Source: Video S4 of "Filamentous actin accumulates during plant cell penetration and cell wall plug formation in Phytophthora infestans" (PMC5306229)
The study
The authors film the actin cytoskeleton in living Phytophthora infestans, the oomycete that causes potato late blight, in germ tubes, in appressoria (swollen infection structures at germ tube tips) and during plant cell infection.

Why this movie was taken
It follows an appressorium lying against a coverslip, with no plant present. The strain expresses Lifeact-eGFP, shown in white on black, which labels filamentous actin; a faint unbound signal also shows cytoplasm and nucleus. Earlier work described two actin forms in this organism: cables (filaments) and plaques (dots). Single panel, spinning disk confocal; each frame is a maximum intensity projection of a Z-stack, one every 30 s, for about 15 min, with the clock printed in min:s. Scale bar 5 µm. No drug treatment is mentioned.

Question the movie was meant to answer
How do the shape and size of the appressorium, and the actin in it and in the adjoining hypha, behave over time?

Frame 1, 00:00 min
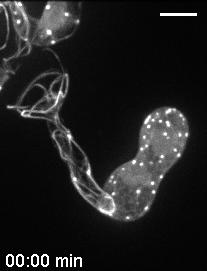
Phytophthora infestans infects by way of a germ tube that stops elongating, swells at its tip into an appressorium, and normally pushes a narrow peg into the host from there. Like other walled tip-growing cells, it is thought to expand by balancing turgor against a yielding wall, with actin helping to place secretion and perhaps support the cortex. Here the appressorium has only glass to press against, so the movie asks whether it holds its shape and how its filamentous actin behaves without a plant.

At the start, the cell has two sharply different actin territories. The germ tube carries long Lifeact-labelled cables, some looping, in a lumen with little cytoplasmic signal, suggesting that most cytoplasm has moved forward and vacuole probably fills the space. The two-lobed appressorium is rich in cytoplasm and holds dozens of plaques, many along its edge as expected for cortical structures, and they are more crowded in the far lobe. Almost no cables are seen there. A bright actin rim caps the germ tube where it meets the appressorium, possibly marking a boundary or a developing plug, though overlap in the projection could contribute. The diffuse brighter zones may include a nucleus. One frame cannot show whether the appressorium is still growing or whether its plaques are stable.

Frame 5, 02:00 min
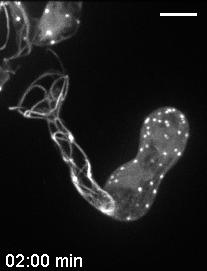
The appressorium holds its size and two-lobed outline over these two minutes, so there is no sign yet of tip growth or a peg. Its actin plaques are mostly stable too: many can be followed in nearly the same places at the cortex, with only small shifts. A few do disappear, including one beside the germ tube cap and one at the waist. Yeast endocytic patches usually turn over within tens of seconds, so this persistence fits the long-lived plaques described in Phytophthora hyphae, possibly anchoring membrane to wall.

The germ tube's cables are more labile. They shift and cross in new patterns, probably through sliding, bundling and filament turnover. The actin cap stays a sharp arc for the first minute, then loosens into a diffuse mesh, so it is a remodelling actin array rather than a fixed ring, though a wall or plug could still lie beneath. In the near lobe, brighter and darker cytoplasm rearrange, probably as organelles or vacuoles move inside an unchanging wall.

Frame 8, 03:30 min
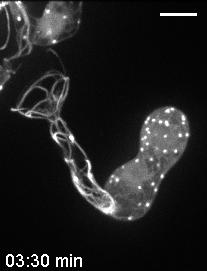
The appressorium still holds its two-lobed outline, while a minority of its plaques change in actin content almost in place. On the near lobe's shoulder, one plaque stays bright to 03:00 and then loses about 40% of its signal by 03:30, without vanishing. One of two dim plaques at the waist brightens steadily to 03:30, while its neighbour only fluctuates. On the far lobe's outer flank, one member of a close pair dims at 02:30 and is gone by 03:00 while its partner stays as bright as before, so this is local disassembly rather than fusion. Most others persist, so plaques probably gain and lose filaments at fixed cortical sites, although a shift in depth could contribute to single-plaque changes.

The germ tube's actin cap is again a bright, continuous arc, so the loosening noted at 02:00 was a fluctuation rather than the start of disassembly. This favours continual renewal at a fixed boundary. Faint strands cross the near lobe's darker zone around 02:30–03:00. They may be fine cables or cytoplasm between vacuoles, so the appressorium may not be strictly cable-free. The germ tube's cables keep their overall layout while locally rebundling.

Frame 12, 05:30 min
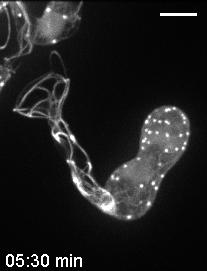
The appressorium again keeps its outline, with no peg, while its plaques go on changing actin content at fixed sites. The shoulder plaque that had dimmed at 03:30 is bright again by 04:00 in the same place, which supports a lasting cortical site that loses and regains filaments, though a change in depth could mimic this. By contrast, the waist plaque that had brightened to 03:30 is gone by 04:00, so a plaque here can peak and disassemble within half a minute. The plaque at the inner waist stays bright to 05:00, then dims. On the far lobe's outer flank, one plaque appears by 04:30 and a second by 05:00, and both persist.

The germ tube remodels more. Its thick bundle on the side facing the appressorium thins into a straighter strand by 05:00, so filaments have probably unbundled, moved away or depolymerised. The cap changes from a sharp rim to a denser mesh filling the tube end, perhaps partly from that actin. In the hypha behind, a faint open cable becomes a hairpin between 04:30 and 05:00, by growth, sliding or bending. Faint strands recur in the near lobe, so some fine cables there remain possible.

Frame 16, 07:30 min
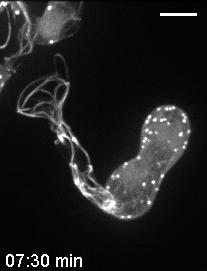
The appressorium still keeps its two-lobed outline with no peg, while its actin plaques continue to be assembled and lost one by one. A plaque appears beside the germ tube cap from 06:00 and persists, close to where one vanished before 02:00, so this may be another cortical site regaining filaments. On the near lobe's outer edge, a second plaque brightens gradually from 06:30 next to a stable one, as expected for local assembly rather than arrival of a finished plaque. Meanwhile two plaques in the middle of the far lobe fade by 06:30, and others appear along its tip edge, so plaque number is roughly maintained.

The germ tube's cap thins to an arc at 07:00 over a dense mass on one side, and by 07:30 this mass becomes a compact ring with a dark centre, roughly 1.7 µm across. Boundary actin has thus drawn together from a rim spanning the tube end. Behind it, a hooked bundle gathers into a compact knot with a small ring beside it. The hyphal cable network keeps withdrawing: its far corner is now about 1.3 µm closer to the germ tube than at 00:00, while the neighbouring hyphae stay put, so the hypha is not simply moving. Contraction of the cables or a retreating protoplast could do this. One edge bundle splits into two strands.

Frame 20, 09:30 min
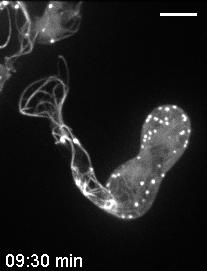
The appressorium keeps its outline and forms no peg, while plaques on the near lobe's outer side turn over. Two plaques assemble inward of the edge: one is bright by 08:30, the other builds from a dim spot at 08:00 to full brightness by 09:00. An older edge plaque is still present alongside them at 08:30 and disappears by 09:00, so this looks like local assembly and loss rather than one plaque sliding. The inner shoulder plaque is still bright at 08:30 and gone by 09:00. If it is the one that recovered at 04:00, its site has lost filaments again. The far lobe keeps its crowd of plaques despite small rearrangements.

In the germ tube, the actin ring of 07:30 fills by 08:30 into a dense mass on one side of the boundary; a dark centre reappears by 09:00 and widens into a ring again by 09:30. The ring may be a looped bundle, actin around a vacuole or actin bordering a narrowing passage; these frames cannot decide. Behind it, a bundle along the wall fans into strands across the lumen, probably by unbundling and sliding. The hyphal cable network withdraws by a further 0.3–0.4 µm or so, continuing its slow retreat toward the germ tube.

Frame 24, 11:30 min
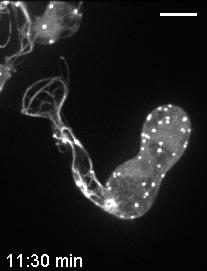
The appressorium again holds its two-lobed shape without a peg, while actin at the germ tube boundary keeps reorganising. The ring seen at 09:30 fills into a dense mass by 10:00, when fine streaks fan from it into the near lobe, probably thin filament bundles. The mass opens slightly off centre by 11:00 and is a small ring with radiating strands by 11:30. Filling and reopening within 30–60 s argues against a steadily narrowing passage and favours a looped or continually renewed filament array. The germ tube's crossing strands thin out as a bundle strengthens along the wall facing the appressorium to 11:00, probably by rebundling, though filament loss could contribute.

Plaque turnover continues. A pair builds up from dim spots between the lobes from 10:30 to 11:30, while the far lobe's group behind the tip thins. A second plaque beside the cap, present by 10:00, persists. On the near lobe's outer side, a faint spot brightens beside an established plaque by 11:00 and is barely separable from it by 11:30. The near lobe's darker zone becomes round and then spreads, so vacuoles or organelles are probably rearranging inside the unchanging wall.

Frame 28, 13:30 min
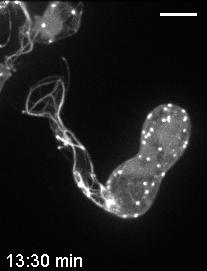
The appressorium still holds its shape without a peg, while actin at the germ tube boundary stays gathered. The small ring fills by 12:00 and is a compact mass at 12:30, with fine streaks spreading from it into the near lobe. By 13:30 a patchy mesh lies along the boundary beside a core that is still solid. Unlike earlier fillings, this one does not reopen into a ring within the interval, so a slow consolidation, as at a forming plug, is possible alongside continual filament renewal.

Plaques keep turning over singly. A faint spot inside the waist becomes a bright plaque by 12:00 and persists, suggesting local assembly, whereas a flank plaque just above the waist dims and is gone by 13:00. One of a mid-far-lobe pair also disappears by then. Beside the cap, two plaques become a short row by 12:30.

In the hypha behind, curved cables straighten into a branched pattern as the network withdraws by another half micrometre or so, trailing a bright bead at its far corner, perhaps where it was attached. A bright node on a germ tube cable thins into a strand by 13:30, probably through sliding and unbundling. A faint strand in the near lobe again hints at fine cables there.

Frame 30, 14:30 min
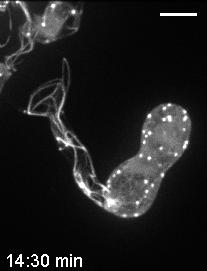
The appressorium ends another minute with its two-lobed outline unchanged and no peg. Over the whole sequence, then, its shape stays stable while its actin is continually remodelled. Most plaques hold their sites over this minute. The group on the far lobe's inner flank loses one member by 14:00, through disassembly or merging. A plaque between the lobes loses nearly half its signal by 14:30, repeating a dip at 12:30 from which it recovered, so this may be another fluctuation rather than loss. A dim one on the outer flank brightens, and a faint spot in the near lobe's row strengthens, so loss is again partly offset by assembly.

At the germ tube boundary, the patchy mesh draws in around the bright core by 14:00, leaving short radiating strands. The core has now stayed filled since 12:00, so filaments gather and spread around it without reopening a ring; whether a wall or plug is closing beneath cannot be seen. In the hypha behind, a single cable is joined by a second strand between 14:00 and 14:30, forming a narrow hairpin, probably by sliding, splitting of a bundle or polymerisation. Faint strands in the near lobe change position, consistent with fine labile cables or cytoplasm between vacuoles.

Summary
The germ tube has probably delivered cytoplasm into a swollen, walled appressorium, leaving a largely cleared lumen spanned by actin cables. Lifeact shows plaques in the appressorium and cables behind it throughout. From 00:00 to 14:30 the appressorium keeps its two lobes and its size, with no peg. Its projected area changes by only about 3%, and it shifts by 0.3–0.5 µm, about half of it shared with the neighbouring cell, so this is not growth.

Most plaques can be followed between 30 s frames, but singles appear and fade. The shoulder plaque dimmed at 03:30, recovered at 04:00 and was lost by 09:00. Of 34 bright plaques at 00:00, about 15 can be followed to 14:30, when 31 are present, so the population outlasts many of its members.

Germ tube cables bundle, split and shift continually. Actin at the boundary is an arc at 00:00 and 03:30, draws into a ring by 07:30 that fills and reopens until 11:30, and is a filled mass with a changing mesh from 12:00 to 14:30. This suggests continual renewal, possibly at a forming plug. The hyphal cable network withdraws steadily toward the appressorium.

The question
The appressorium's shape and size are stable: 00:00, 07:30 and 14:30 show the same outline without measurable extension, swelling or a peg. Its actin is plaque-dominated and dynamic. Plaques mostly stay put over short intervals but are lost and assembled singly, as 02:30–04:00 and 08:00–09:30 show. The adjoining germ tube and hypha keep cables that reorganise faster, as comparing 00:00, 07:30 and 14:30 shows.

The movie answers clearly for shape and for the two actin patterns, but only partly for plaque lifetimes and fine cables, because 30 s sampling and projection hide brief events and depth. One appressorium without a plant cannot show whether host contact changes this.

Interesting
1. The hyphal cable network narrows, and its far corner moves roughly 3 µm toward the appressorium by 14:30, far more than the appressorium or neighbouring hyphae shift. Lifeact signal in that network falls by about 40% while the appressorium's diffuse signal does not, so bleaching is not the reason. The protoplast may be withdrawing, or cables contracting. In another movie of this study, cables likewise remain where cytoplasm retreats before a plug forms, and *P. palmivora* cysts empty as the appressorium differentiates (PMC6775453). I am confident of the movement, not the cause. Membrane and wall dyes, then myosin inhibition, would separate these.

2. Boundary actin passes from arc to reopening ring to filled mass, so a slow change may underlie the cycling. Early plug formation is a good candidate: in the study's plug movie Lifeact gathers at the site within minutes and fades only after about 20 min, and plugs accompany cytoplasmic retraction in germ tubes and may conserve resources (PMC7540312). Here no wall is visible. Confidence is moderate for the behaviour and low for its function. Callose or wall staining, photobleaching of cytoplasmic GFP across the boundary and low-dose latrunculin would test it.

3. Some cortical sites may be reused: the shoulder plaque dimmed and recovered, and one beside the cap vanished by 01:00 with another nearby from 06:00. But the shoulder site stayed empty after 09:00, so reuse is not general. A plaque at the outer waist lasts the whole movie. These could be membrane–wall attachment points. Confidence is low to moderate, since different plaques could occupy one place. Faster three-dimensional imaging, photobleaching single plaques and mild plasmolysis would test it.

